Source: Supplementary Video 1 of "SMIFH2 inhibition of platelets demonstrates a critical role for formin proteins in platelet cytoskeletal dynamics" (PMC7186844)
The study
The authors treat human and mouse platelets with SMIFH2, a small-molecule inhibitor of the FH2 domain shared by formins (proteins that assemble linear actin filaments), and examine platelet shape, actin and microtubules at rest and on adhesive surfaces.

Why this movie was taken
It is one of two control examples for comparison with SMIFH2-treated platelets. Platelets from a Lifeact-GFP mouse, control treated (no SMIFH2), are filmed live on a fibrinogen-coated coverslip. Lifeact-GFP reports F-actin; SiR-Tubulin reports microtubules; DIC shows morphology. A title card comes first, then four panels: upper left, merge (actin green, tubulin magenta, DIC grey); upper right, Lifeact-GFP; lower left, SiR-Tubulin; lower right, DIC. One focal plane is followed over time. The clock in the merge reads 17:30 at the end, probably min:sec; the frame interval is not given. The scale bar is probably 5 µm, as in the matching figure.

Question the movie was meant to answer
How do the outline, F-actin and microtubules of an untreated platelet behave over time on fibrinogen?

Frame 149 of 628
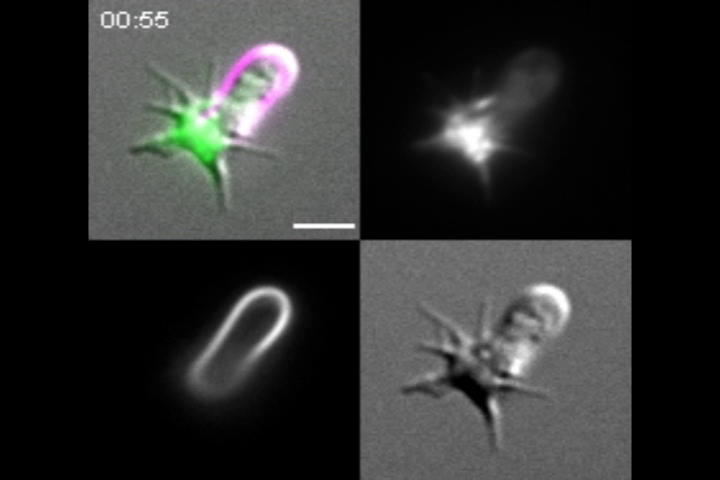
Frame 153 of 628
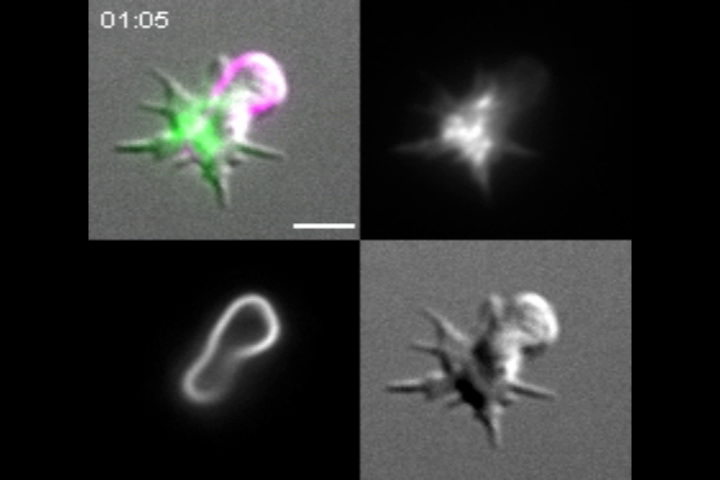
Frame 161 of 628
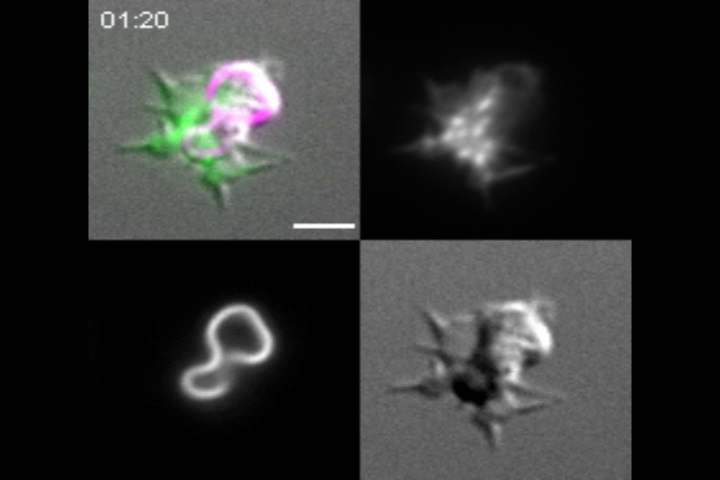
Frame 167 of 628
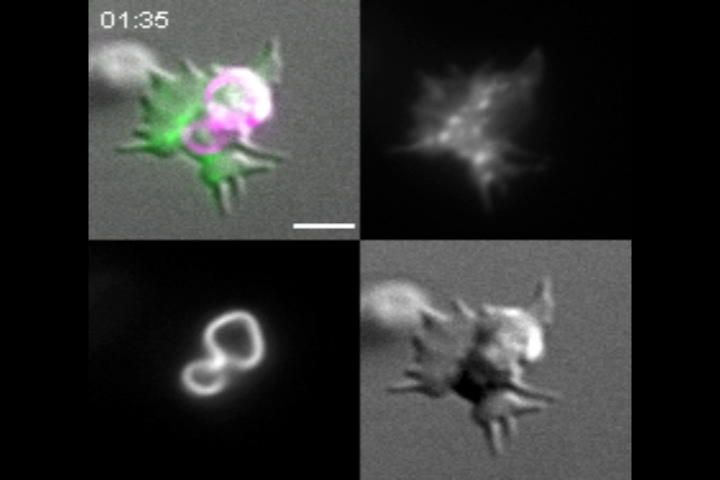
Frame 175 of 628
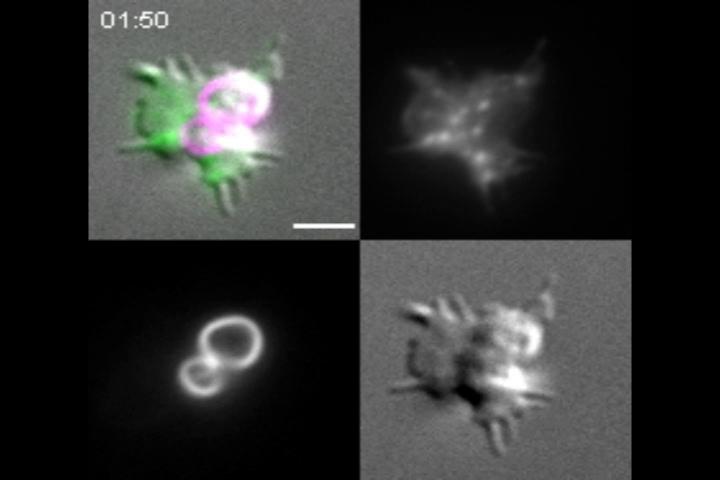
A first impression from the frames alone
The marginal band folds from one loop into two unequal loops that then stack. Seen: the single SiR-Tubulin loop is nearly parallel-sided at 0:55, waisted at 1:05, two-lobed at 1:20 and two rounded loops by 1:50. The smaller loop, on the actin-hub side, then slides beneath or above the larger one by 3:35. The signal stays a continuous bundle, and the earlier notes found little change in projected contour. Established: tilting a flat ring cannot create a concave waist, and coiling with motor-driven elongation is described for activated platelets. Inference: the ring twists and folds onto itself at roughly constant length, so spreading recycles the resting coil instead of dismantling it. The unequal lobes suggest that the fold is positioned by the boundary between the actin hub and the body.

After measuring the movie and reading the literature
Platelet's microtubule ring pinches, then folds over itself
In one mouse platelet settling on fibrinogen, the single ring of microtubules narrows at a waist, becomes two unequal loops and folds one over the other within about three minutes, which the source paper already shows and draws.

First, what could not be tested or came out against. One focal plane cannot show whether the ring crosses itself or keeps its true length. No movie perturbs myosin or motors, so the cause is untested. The idea that the edge of the actin hub sets the fold holds in one of two control cells.

A resting platelet is held flat by a ring of microtubules, the marginal band. In this control mouse platelet the ring is first a tilted oval. Once the actin-rich pole has gripped the fibrinogen it becomes a long loop (frame 149), narrows at one place (153), and by 161 its two sides are not resolved at the waist. The sides are 35-43 px apart at frame 149, with no waist; at 157 they are 30, 17 and 51 px apart in the hub-side lobe, waist and far lobe. Two unequal loops follow, about 108 and 164 px around at frame 167, and the smaller comes to overlap the larger. The observation is confirmed in this cell.

The second control movie repeats the waist in its one measurable platelet: separations of 10-12, 0, then 16-18 px at frame 145, while the axis shortens from 67 to 39 px. It ends as an S/Z, not stacked loops. So the waist is 2 of 2 and the stacking 1 of 2. The two SMIFH2 movies show no fold, but their rings could not be measured.

The reading is partly supported. Projected length is 243-296 px at frames 149-185 depending on method, which favours bending over growth; a rough 311 px before the fold and 233 px at the end speak against strict constancy. SiR signal is steady while the waist forms in both cells, then falls 18% by frame 225 and 74% by 625 in matched windows, faster than Lifeact; bleaching cannot be excluded, so 'recycled, not dismantled' is not shown. 'Twists' is not shown either: through frame 161 each side of the large lobe leads to the same side of the small one. The waist lies just beyond the steepest fall in Lifeact here, but at about 95% of maximum in the second cell.

The source paper has this result. Its text names the twisting and contraction of the coil, Figure 3A shows this very cell with an arrow on the two-lobed stage, and Figure 8A draws an unequal figure of eight. Fixed cells in Supplementary figure 1C show kinked rings but no clear stacked loops. Outside it, PMC5860797 models out-of-plane coiling on activation; the 2014 paper behind it could not be opened. Only measurements on two cells are left as new. The movie's scale bar is probably about 2 um, not 5 (inference).

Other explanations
1. Planar, uncrossed pinch with no folding (5%). For: strands uncrossed at 153-161. Against: a waist strand out of focus and later overlap.
2. True half-twist into a crossed figure-eight in the late state (25%, a variant of the same coiling). For: closed small loop and bright junction from 169; the paper draws an eight. Against: uncrossed strands beforehand; junction near clipping. Not testable here.
3. Two separate rings (under 2%). Against: one loop followed continuously.
4. Tilt or focus drift alone (under 3%). For: tilt dominates frames 121-143. Against: tilting a flat oval cannot give a concave waist; seen in 2 of 2 control platelets.
5. Motor-driven elongation as main cause (cannot tell). No growth of projected contour was seen, but foreshortening and a 20% method difference at frame 185 could hide it. Cortical compression fits equally well.

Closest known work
PMC7186844 (source, opened): nearest; same cell and event, shown, named and drawn. Left over: measurements of waist and projected length.
PMC5860797 (2018 simulation, opened): nearest outside the source. Activated marginal bands coil out of plane into a saddle, fitted by an overcurved circle against published images; it notes that surface tension may make curvature non-constant. Same class of shape; here live, adherent, with unequal loops.
PMC3897189 (Diagouraga et al. 2014): could not be opened; known only through PMC5860797 and PMC11285727.
PMC11285727 (2024 review, passages read): coiling on activation, motors and cortical tension as competing causes.
PMC6678703 (2019 review, passages read): coil compressed into the centre on activation.
PMC7281675 (2020, passages read): live SiR-tubulin on collagen IV and fibrinogen; microtubule extensions, not ring folding.

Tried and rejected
Hub edge as the position of the fold: rejected as a general claim, holds in 1 of 2 cells. Ridge-filter skeleton length: unusable before 149 and counts overlap once after 225. Minimal-path traces failed at 139 and 225. Turning number of 1 assumed an uncrossed path, so it tests nothing. Junction brightness as a strand count: rejected because of clipping. Unmasked s003 totals were contaminated by passing platelets and were replaced by masked totals. Outer-width measure shows a shallower waist here (39-43 px between lobes of 46-47 and 63-72) than strand separation does, because of blur. SMIFH2 rings could not be measured. Bleaching against loss of polymer: unresolved.

